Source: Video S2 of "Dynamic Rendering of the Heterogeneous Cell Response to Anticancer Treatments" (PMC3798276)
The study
The authors expose human ovarian carcinoma cells (IGROV-1), growing exponentially in culture, to a range of X-ray doses (0.5, 2.5, 5 or 10 Gy) or leave them untreated. They track individual cells and their descendants by time-lapse microscopy, measure cell cycle phases by flow cytometry in parallel, and use both to build a computer model of proliferation.

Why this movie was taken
It is the representative irradiated sample (5 Gy); a separate movie shows an untreated control. It is a single panel of one field in a multi-well plate, in transmitted-light phase contrast with a 10× objective. There is no fluorescent marker or colour. Irradiation is at 0 h, and all cells present then are called generation 0. Images were captured every 20 min for 72 h. The caption says one frame per hour is shown, but this file has 27 frames with a printed clock running from 0 h to 69 h, so use the clock for timing. No scale bar is given.

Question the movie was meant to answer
What do individual cells and their descendants do over about three days after a 5 Gy X-ray dose, and when?

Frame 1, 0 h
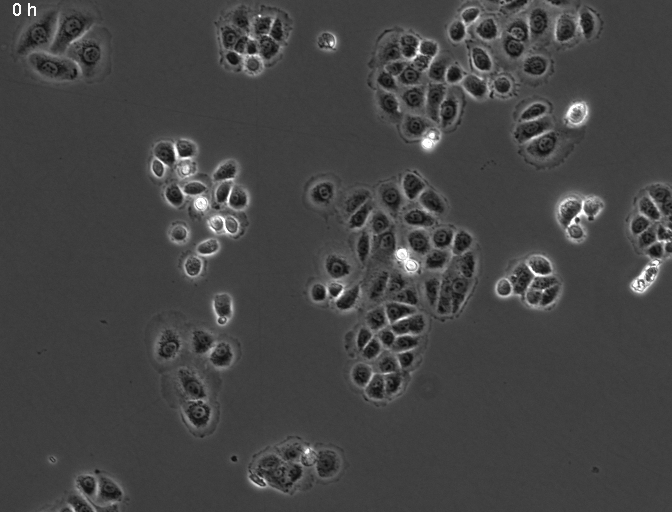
These IGROV-1 ovarian carcinoma cells grow as epithelial islands on the dish, each probably founded by one or a few cells whose descendants stayed attached. Most are flat, tightly packed polygons with thin lamellae along the island's free edge, and many show a nucleus with dense nucleoli, the look of interphase cells. Wide empty ground between islands means space is not yet limiting growth.

An exponentially growing culture is asynchronous, so the 5 Gy dose catches generation 0 in G1, S, G2 and mitosis alike. Phase contrast reads this only at mitosis, when a cell rounds up and turns bright. The touching bright pair in the central island is probably a division just finishing, though single bright round cells could equally be dying or loosely attached. The broad, well-spread cells at the lower left show that size and spreading already vary, so large cells later cannot all be blamed on radiation.

X-rays break DNA within moments, and in other cells ATM/ATR checkpoint signalling then holds cells in G1, S or G2 for repair. None of that is visible yet: this is effectively the pre-response baseline. The experiment asks which cells delay, divide, fail division or die, and whether their descendants inherit the trouble.

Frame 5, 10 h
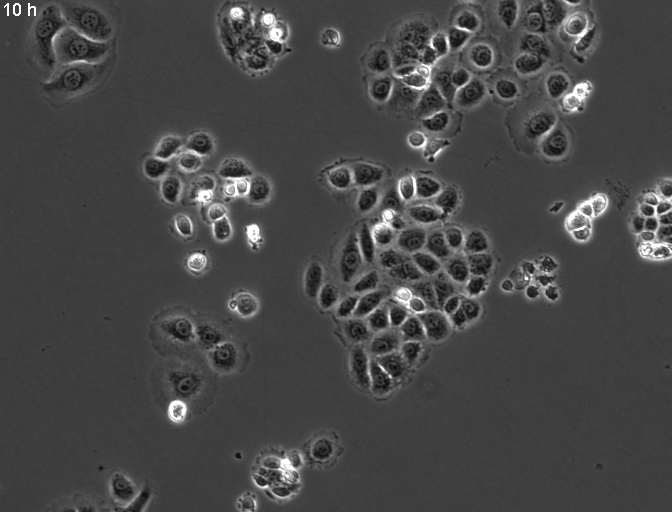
Most cells are still in interphase, spread and attached, while a few clusters fail early. The bright pairs in the central island and below the upper one flatten within 2-5 h, supporting late divisions already under way at irradiation. Mitotic entry then nearly stops: bright, rounded bodies fall from about nine at 0 h to about three at 5 h, while untreated cells in the companion movie keep dividing through these hours. That fits damage signalling through Chk1/Chk2 delaying mitosis, although the two fields differ in crowding. The four large upper-left cells stay four. By 10 h the lull is easing: a few pairs appear, and the lowest of the five large lower-left cells rounds up.

The small cluster right of the central island collapses by 2 h into dark, shrunken bodies that then barely change: almost certainly death. Such speed and synchrony do not fit death after a faulty mitosis; shared vulnerability or prior stress is my guess. From 7 h, the upper-left and bottom islands contract, with bright, rounded cells losing attachment.

Rounding alone remains ambiguous. The bright cell beside the three-cell group respreads by 2 h, apparently undivided; a cell there rounds at 7 h and is lobed by 10 h, either dividing abnormally or dying.

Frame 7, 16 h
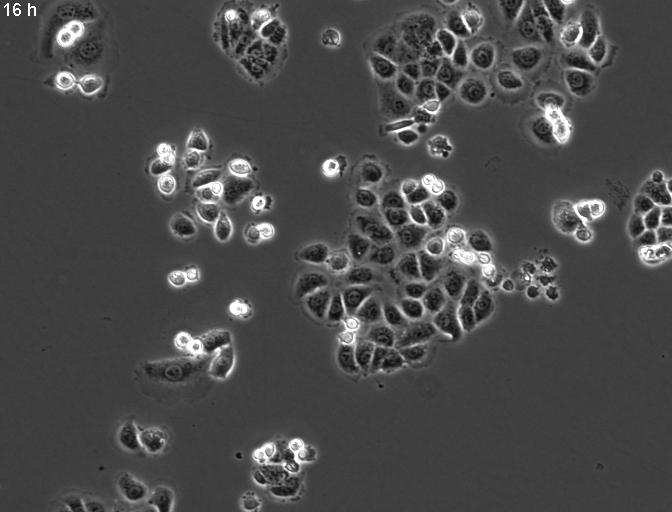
Many generation 0 cells now enter mitosis and divide, ending the quiet spell: bright, rounded bodies rise from about three at 5 h to about thirty at 16 h, divisions among them. Of the four large upper-left cells, still flat at 13 h, two have become bright daughter pairs by 16 h; the other two have not divided. The lowest of the large lower-left cells, rounded at 10 h, is a pair by 13 h, and both daughters drift clear of the group and flatten by 16 h. A second cell of that group has also produced a pair, as has the lone round cell above it, and several bright pairs appear in the central island.

This fits release from a G2 delay: in other cells, fading Chk1/Chk2 signalling lets Cdk1-cyclin B drive mitosis. Untreated cells show no such lull and surge, which favours delay over ordinary cycle timing. Division does not prove complete repair; daughters may inherit broken or missegregated chromosomes.

The lobed cell I thought might be dying was dividing: its daughters have attached. The contracted upper-left island partly reflattens, so that rounding was not uniformly lethal. Below the upper island, one of the two daughters of the division finishing at 0-5 h shrivels by 13 h into a ragged body, probably dying soon after its own birth while its sister remains intact.

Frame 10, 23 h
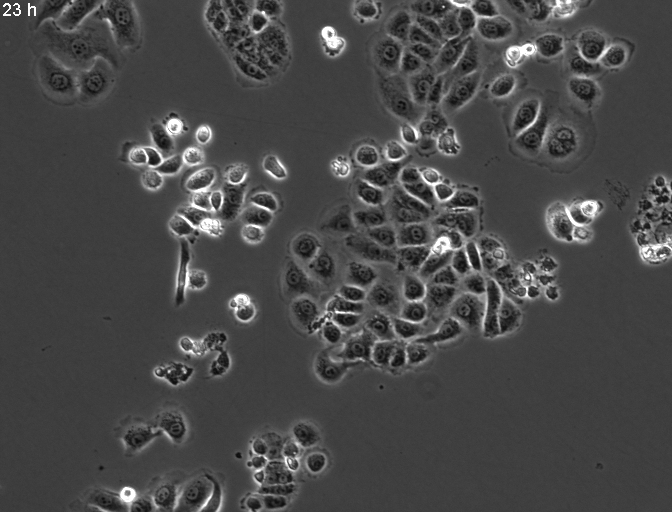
The burst of divisions gives way to re-entry into interphase, while death removes other cells. Both daughter pairs in the upper-left group flatten by 18 h and have spread broadly by 23 h, around an original cell that has still not divided; the central island's pairs also reattach, and few new mitoses appear. Most of these daughters are now generation 1, possibly with inherited damage.

The lower-left large-cell group collapses between 16 and 18 h into dark, granular remnants, the fresh pair included, and the right-edge island fragments at the same time. Dividing and non-dividing neighbours die together, so failed mitosis alone cannot explain it. The two daughters that had left the group by 13 h survive just below it, which hints at something local to the patch, though shared ancestry is not excluded. At the central island's left margin, a cell blebs at 21 h and is debris by 23 h, resembling apoptosis.

Below the upper-right island, a cell that was bright and lobed at 16 h and blebbing at 18 h has respread by 23 h as one very large cell holding about three nucleus-like profiles. That suggests mitotic exit without cytokinesis, with the chromosomes split among several nuclei.

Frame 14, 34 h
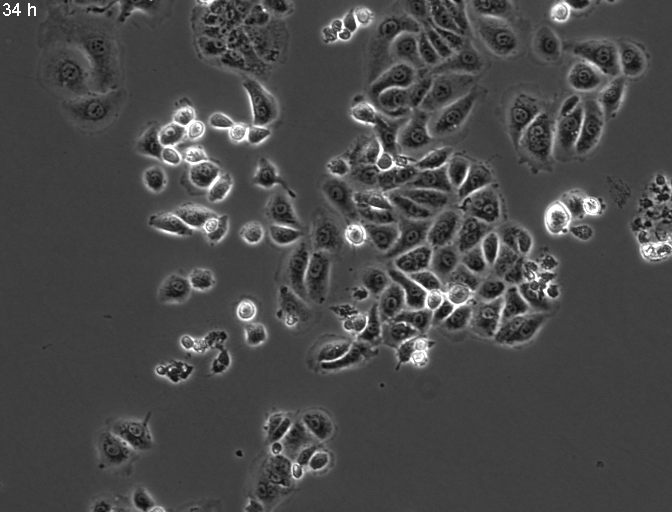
The population no longer responds in step: mitosis, prolonged interphase and death now run side by side. Bright, round cells appear at scattered sites in the central island rather than in a wave. One rounded there at 29 h looks paired by 31 h, and a bright pair at the lower margin at 26 h flattens by 29 h, so some lineages still divide. By contrast, the large upper-left cells spread thinner with no visible division. One, recognisable by three or four dark nucleoli, is an original cell that has not divided since irradiation; the two below it are daughters born by 16 h. They are probably growing while arrested or slowly cycling, as long-arrested MCF7 cells do after X-rays (PMC13082645); phase contrast cannot say which phase. The daughters at the lower left, born by 13 h, also stay two.

Rounding was partly reversible: the leftmost cluster loosens into motile single cells, some trailing tails, and the granular upper island regains broad lamellae. A bright, blebbing cell at the central island's left margin at 31 h is probably dying; another bright, irregular cell at the lower edge at 34 h may be dying or dividing.

The large cell with several nuclei below the upper-right island survives, still showing two or three profiles from 26 to 34 h, so failed cytokinesis did not kill it within half a day.

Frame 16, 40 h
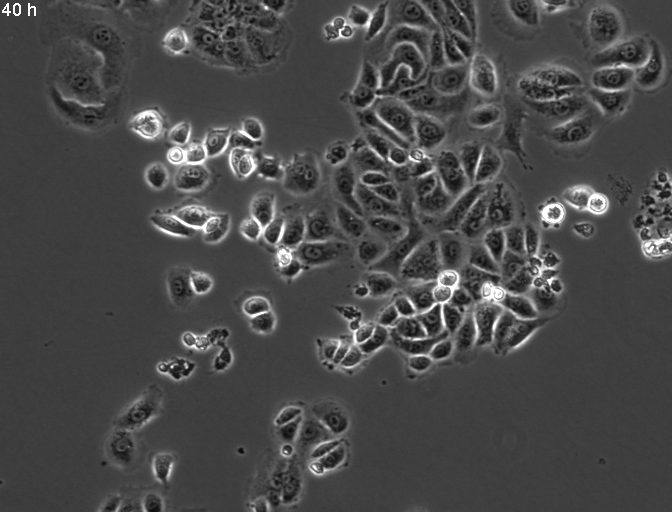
The central island keeps proliferating despite the damage, still without a common rhythm. At its lower-left corner, two spread cells give way to a bright, rounded body at 37 h and then three or four small cells by 40 h, so at least one division was probably completed there. A bright pair farther up flattens between 37 and 40 h. Another pair deep in the island, already up at 37 h, has not spread by 40 h, and a new bright pair appears near it. The bright lower-edge cell of 34 h was probably dividing: small, attached cells occupy its place.

Rounding has other outcomes. The isolated bright cell to the left respreads beside its neighbour and they remain two, so it either slipped out of mitosis or never entered it. In the leftmost cluster, a two-lobed bright body at 37 h looks like one rough cell at 40 h, suggesting failed cytokinesis or early death.

The large upper-left cells stay flat and undivided, strengthening the case for prolonged arrest. Motile cells from the left approach the central island.

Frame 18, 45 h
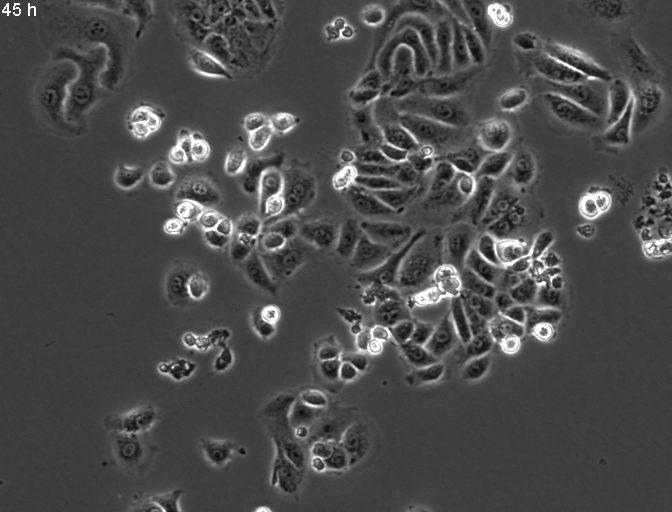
Mitosis is now frequent but often looks abnormal, so descendants of the irradiated cells are still cycling with, probably, inherited chromosome damage. One bright pair in the central island flattens by 42 h, as completed division should. Its neighbour has stayed rounded from 37 to 45 h and roughens beside a new irregular bright body as a gap opens in the sheet, which looks like stalled division or death.

In the leftmost cluster, the rough body I suspected of failed cytokinesis resolves into at least three lobes. Multipolar division, fragmentation or clustering of neighbours could explain that. Just below, spread neighbours round up together by 42 h, perhaps sisters sharing cycle timing. A rounded cell beside the upper-left island respreads as a spindle, apparently undivided.

A large cell that stretches to the island's left margin keeps two nucleus-like profiles, making failed cytokinesis plausible. The giant upper-left cells shift and retract, but do not divide.

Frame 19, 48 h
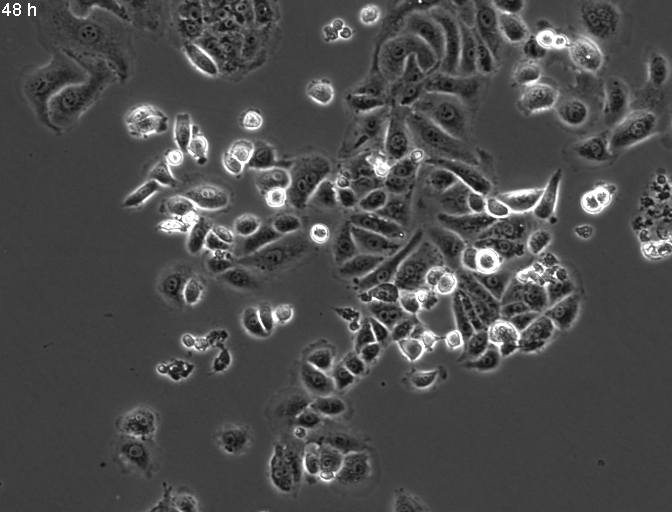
Division, failed rounding and death continue side by side, while migration reshapes the islands. In the central island, the pair rounded since 37 h is still up at 48 h, at least 11 h and far longer than an ordinary mitosis, so arrest or death now looks likelier than slow division. The irregular body beside it has shrunk, and the gap persists. At the gap's lower edge, a spread cell gives way to two small, bright bodies joined by a thin strand: perhaps daughters with a lingering bridge, though retracting neighbours could look similar. At the right edge, the ragged fragments are largely the remains of the cluster that died by 2 h, which the growing island has surrounded and drawn together, so they say little about fresh death.

To the left, the isolated bright cell and its dark neighbour become three cells, suggesting division. The lobed body in the leftmost cluster stays rough and unspread, weakening the case for a completed multipolar division.

Upper-right spindle cells shorten and separate, while left-hand cells press against the central island. The giant upper-left cells still do not divide.

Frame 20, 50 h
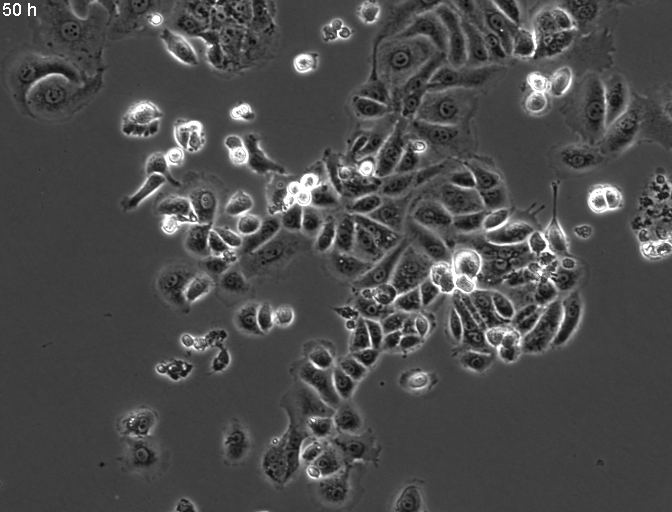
The irradiated lineages keep entering mitosis, and one probably shows how a failed division compounds itself. At the central island's left margin, four tightly clustered bright bodies now occupy the place of the large cell with two nucleus-like profiles. In other cells, a binucleate cell carries extra centrosomes and can divide in several directions, so multipolar mitosis fits; blebbing death or crowding by the rounded neighbour could look similar.

Elsewhere, the long-rounded pair is coarse and still unspread beside newly swollen, unequal bright bodies, strengthening the case for death. The rough round cell at the lower right is now several-lobed, either dividing abnormally or fragmenting. The strand-linked bodies are replaced by small, flat cells and the gap narrows, so they probably respread; a lasting chromosome bridge now looks less likely.

Upper-right cells flatten broadly, showing that much of their rounding was reversible. The giant upper-left cells change shape but remain undivided.

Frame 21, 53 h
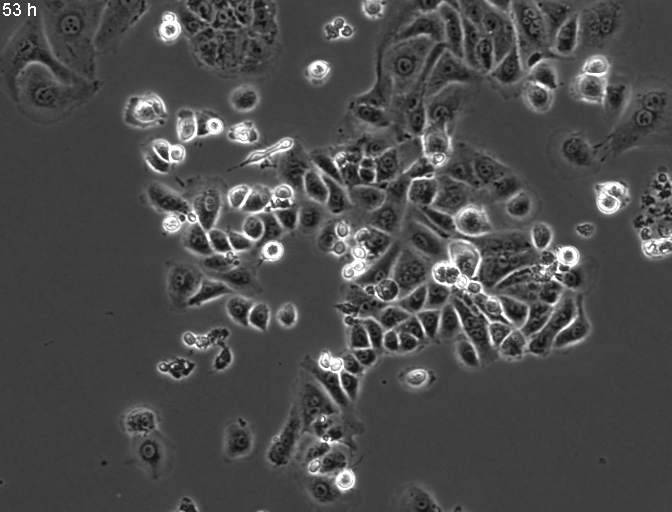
Lineages keep committing to mitosis, with mixed outcomes. The broad, flat cell at the central island's left margin has apparently rounded into a bright sphere with a dark central mass and a trailing fibre, as expected of early mitosis, so a spread, probably slow-cycling cell can still try to divide. New round cells inside the island and beside the upper-left island may be doing the same.

The several-lobed cell at the lower right gives way to flat, attached cells, favouring a completed division over fragmentation. The isolated right-hand pair, however, becomes irregular instead of spreading, so failed division or death is likely. One of the long-rounded bodies is now coarsely granular, strengthening the case for death.

The four clustered bodies are replaced by one rounded body, debris and nearby cells, and small bright bodies appear among spread neighbours deeper in; without continuous tracking, multipolar division stays unconfirmed. The giant upper-left cells remain undivided.

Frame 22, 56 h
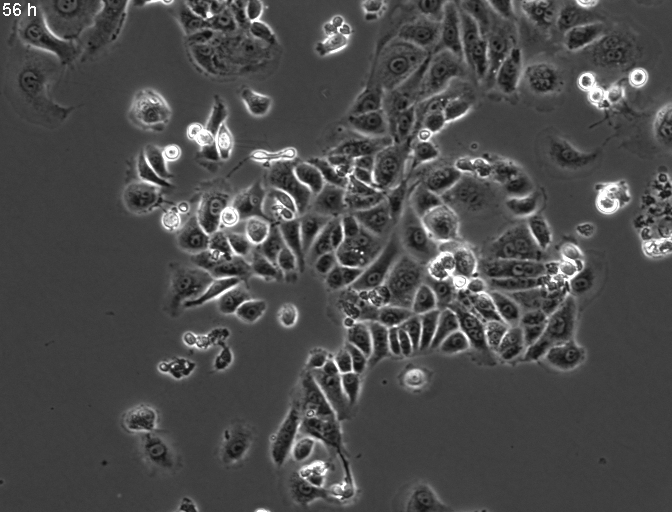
Much of the rounding at the central island's left margin proves survivable: flat, polygonal cells replace most of the small bright bodies, and the left-hand cells have joined the island, closing much of the bay between them. Division, respreading and immigration probably all contribute. One reattached cell holds bright granules, perhaps vacuoles or engulfed debris. The sphere with the trailing fibre is no longer identifiable among these cells, so its division is unproven. At the head of the lower column, a bright pair gives way to small attached cells, suggesting completed division.

Other attempts apparently fail. The round cell inside the island loses its bright rim but stays single and rough, and the lobed leftmost body settles into one granular cell; both fit mitotic exit without cytokinesis, although neither nucleus can be read. At the upper right, small bright spheres replace a rounded pair, more likely fragmentation than division. The irregular right-hand pair barely changes, favouring death. The giant upper-left cells migrate, undivided.

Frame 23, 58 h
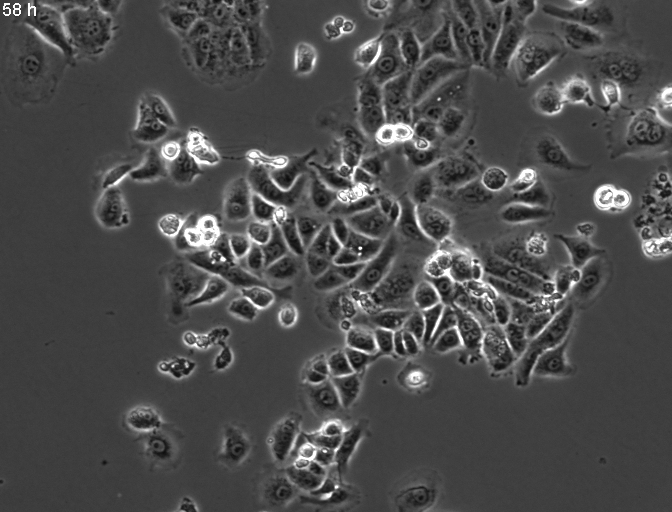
Rounded cells keep resolving in different ways. At the central island's left margin, three touching, similar-sized bright bodies appear. A three-way division is possible: tetraploid cells, which carry extra centrosomes, can divide multipolarly or cluster the poles and divide in two (PMC11287020). But one bright sphere already stood there at 56 h beside a broad cell, so an ordinary pair next to a rounded neighbour explains the trio as well.

The leftmost lobed body, rounded for about 20 h, finally spreads as at least two adjoining cells, one apparently holding two nuclei. Cytokinesis was therefore probably partial rather than wholly absent, and the prolonged rounding was not lethal.

Other cells probably divide in two. A new, even pair appears in the column above the island, rounding up and splitting within about 2 h. The irregular right-hand pair is now two smooth spheres, so my leaning toward death looks wrong. The upper-right spheres I called probable fragments are replaced by attached, spreading cells, again favouring survival. Farther right, a broad cell shows two nucleus-like profiles, suggesting failed cytokinesis.

Death probably claims the bright cells left of the island, now one rough body. The lower column splits as its cells pull apart, and the giant upper-left cells remain undivided.

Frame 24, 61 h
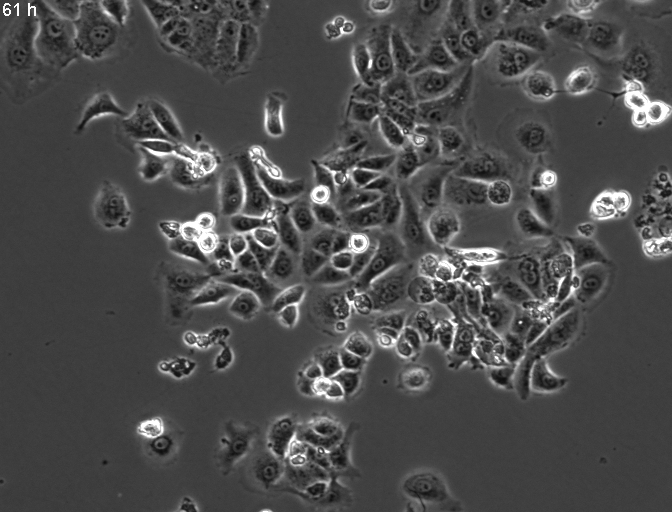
The central island now gains and loses cells at once. Two cells inside it round into smooth, bright spheres, probably entering mitosis, while the even pair in the column above gives way to flat, attached cells, supporting completed division.

The three bodies at the left margin remain bright and rounded, compatible with slow or failing division. The rough body next to them, rounded since about 50 h, shrinks to a dark remnant, so it probably died. At the upper right, a new cluster of three or four bright bodies is ambiguous.

Near the lower right of the island, bright granular cells become dark, swollen, vacuole-filled bodies, suggesting dying cells losing membrane integrity. Nearby cells shrink and pull apart, and the lower column separates from the sheet, so death is probably weakening local cohesion. A spread cell beside this area shows several nucleus-like profiles, consistent with failed cytokinesis.

Of the two lower-left daughters born by 13 h, neither of which has divided in some 45 h, one shrinks into a bright, irregular body against its flat sister: late death or an attempted mitosis. The isolated right-hand pair turns irregular again, reviving death as the likelier outcome. The giant upper-left cells stay undivided.

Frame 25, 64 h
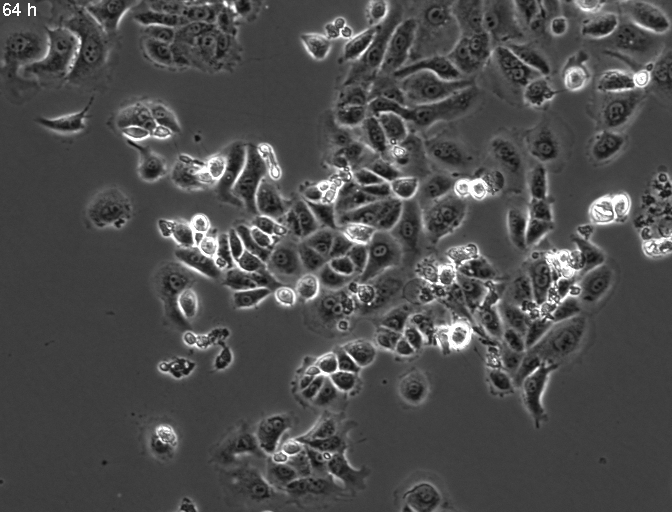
Many rounded cells resolve in this interval, and the split between survival and failure continues. At the upper right, flat, attached cells and one remaining bright body replace the ambiguous cluster. Recovery, probably after division, now fits better than fragmentation, although several nucleus-like profiles in one cell leave incomplete cytokinesis possible.

Of the two spheres inside the central island, one gives way to small, unequal bright bodies, suggesting abnormal division or fragmentation. The other becomes a single elongated body, perhaps leaving mitosis undivided. Along the island's right edge, a partly rounded cell flattens as one large cell with an apparently irregular nucleus; mitotic slippage could explain this, but it may never have entered mitosis. A new bright pair nearby and two rounded cells at the island's lower margin suggest continued mitotic entry.

The swollen lower-right cells break down further into debris, supporting death. The isolated right-hand pair remains unspread, and the giant upper-left cells reshape their edges without dividing.

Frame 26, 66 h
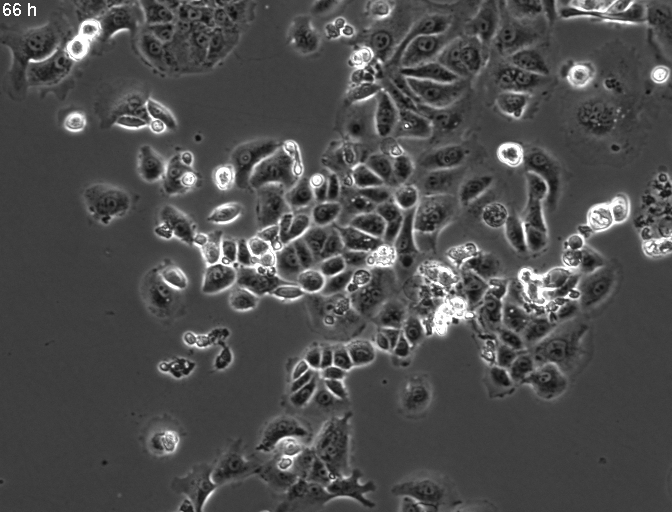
At least one giant upper-left cell probably breaks its long arrest. Where the giant with three or four nucleoli lay spread at 64 h, two touching, even bright spheres now sit, with the neighbouring giants still in place on either side, as expected of a late division. That giant can be followed back to the original four, so this is probably a generation 0 cell reaching its first division some 64-66 h after the dose. A small neighbour rounding up there is less likely but possible.

Below them, the tailed spindle cell is replaced by a round one, either entering mitosis or detaching. Right of the central island, the new pair gives way to flat, attached cells, supporting completed division, while a spread neighbour apparently rounds up around a dark central mass, probably condensed chromosomes. Inside the island, two slim, intact cells lie where unequal bright bodies were at 64 h, so that cell may have divided after all.

Death advances too. The lower-right rounded cell becomes ragged bright clumps, and a blebbing, granular body replaces spread cells inside the island; it may be the elongated cell I thought was leaving mitosis. At the upper right, one huge, thin cell with several nucleus-like profiles now occupies ground where several smaller cells lay, but its origin is untraceable.

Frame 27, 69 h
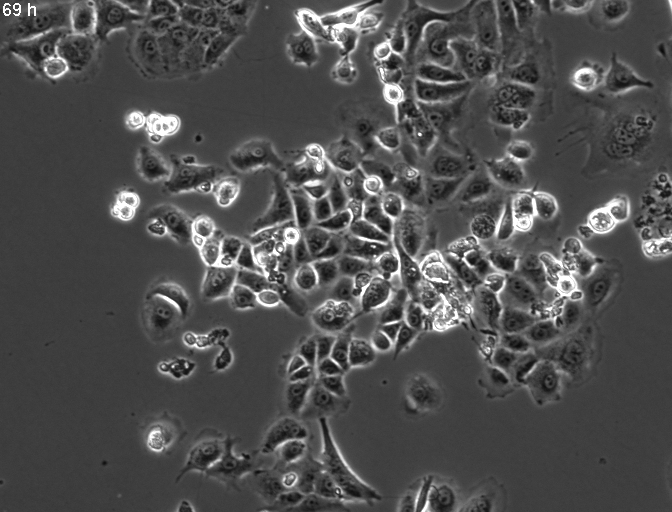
In this last frame, irradiated lineages are still dividing, often unevenly, nearly three days after the dose. The upper-left pair is replaced by attached cells and one bright sphere, strengthening the case that an arrested giant divided late; the sphere could be a daughter not yet spread or another cell rounding. The dark-centred sphere right of the central island gives way to attached cells, perhaps daughters.

The isolated granular cell at the far left, flat since 56 h with perhaps two nuclei, gives way to three or four touching bright lobes. Multipolar mitosis of a binucleate cell would fit; apoptotic blebbing remains possible. Above it, the cells that came from the long-rounded leftmost body, one apparently binucleate, round up together as several bright bodies, either another mitosis or a joint detachment. At the lower left, the bright irregular daughter has not spread or divided in about 8 h, so it is probably dying.

The huge upper-right cell contracts, trailing retraction fibres, and still shows several nucleus-like profiles, supporting polyploidy after failed cytokinesis, though cell fusion is possible. The blebbing body inside the island is gone, by detachment or respreading, so its death is unproven. The isolated right-hand pair remains unspread, favouring death.

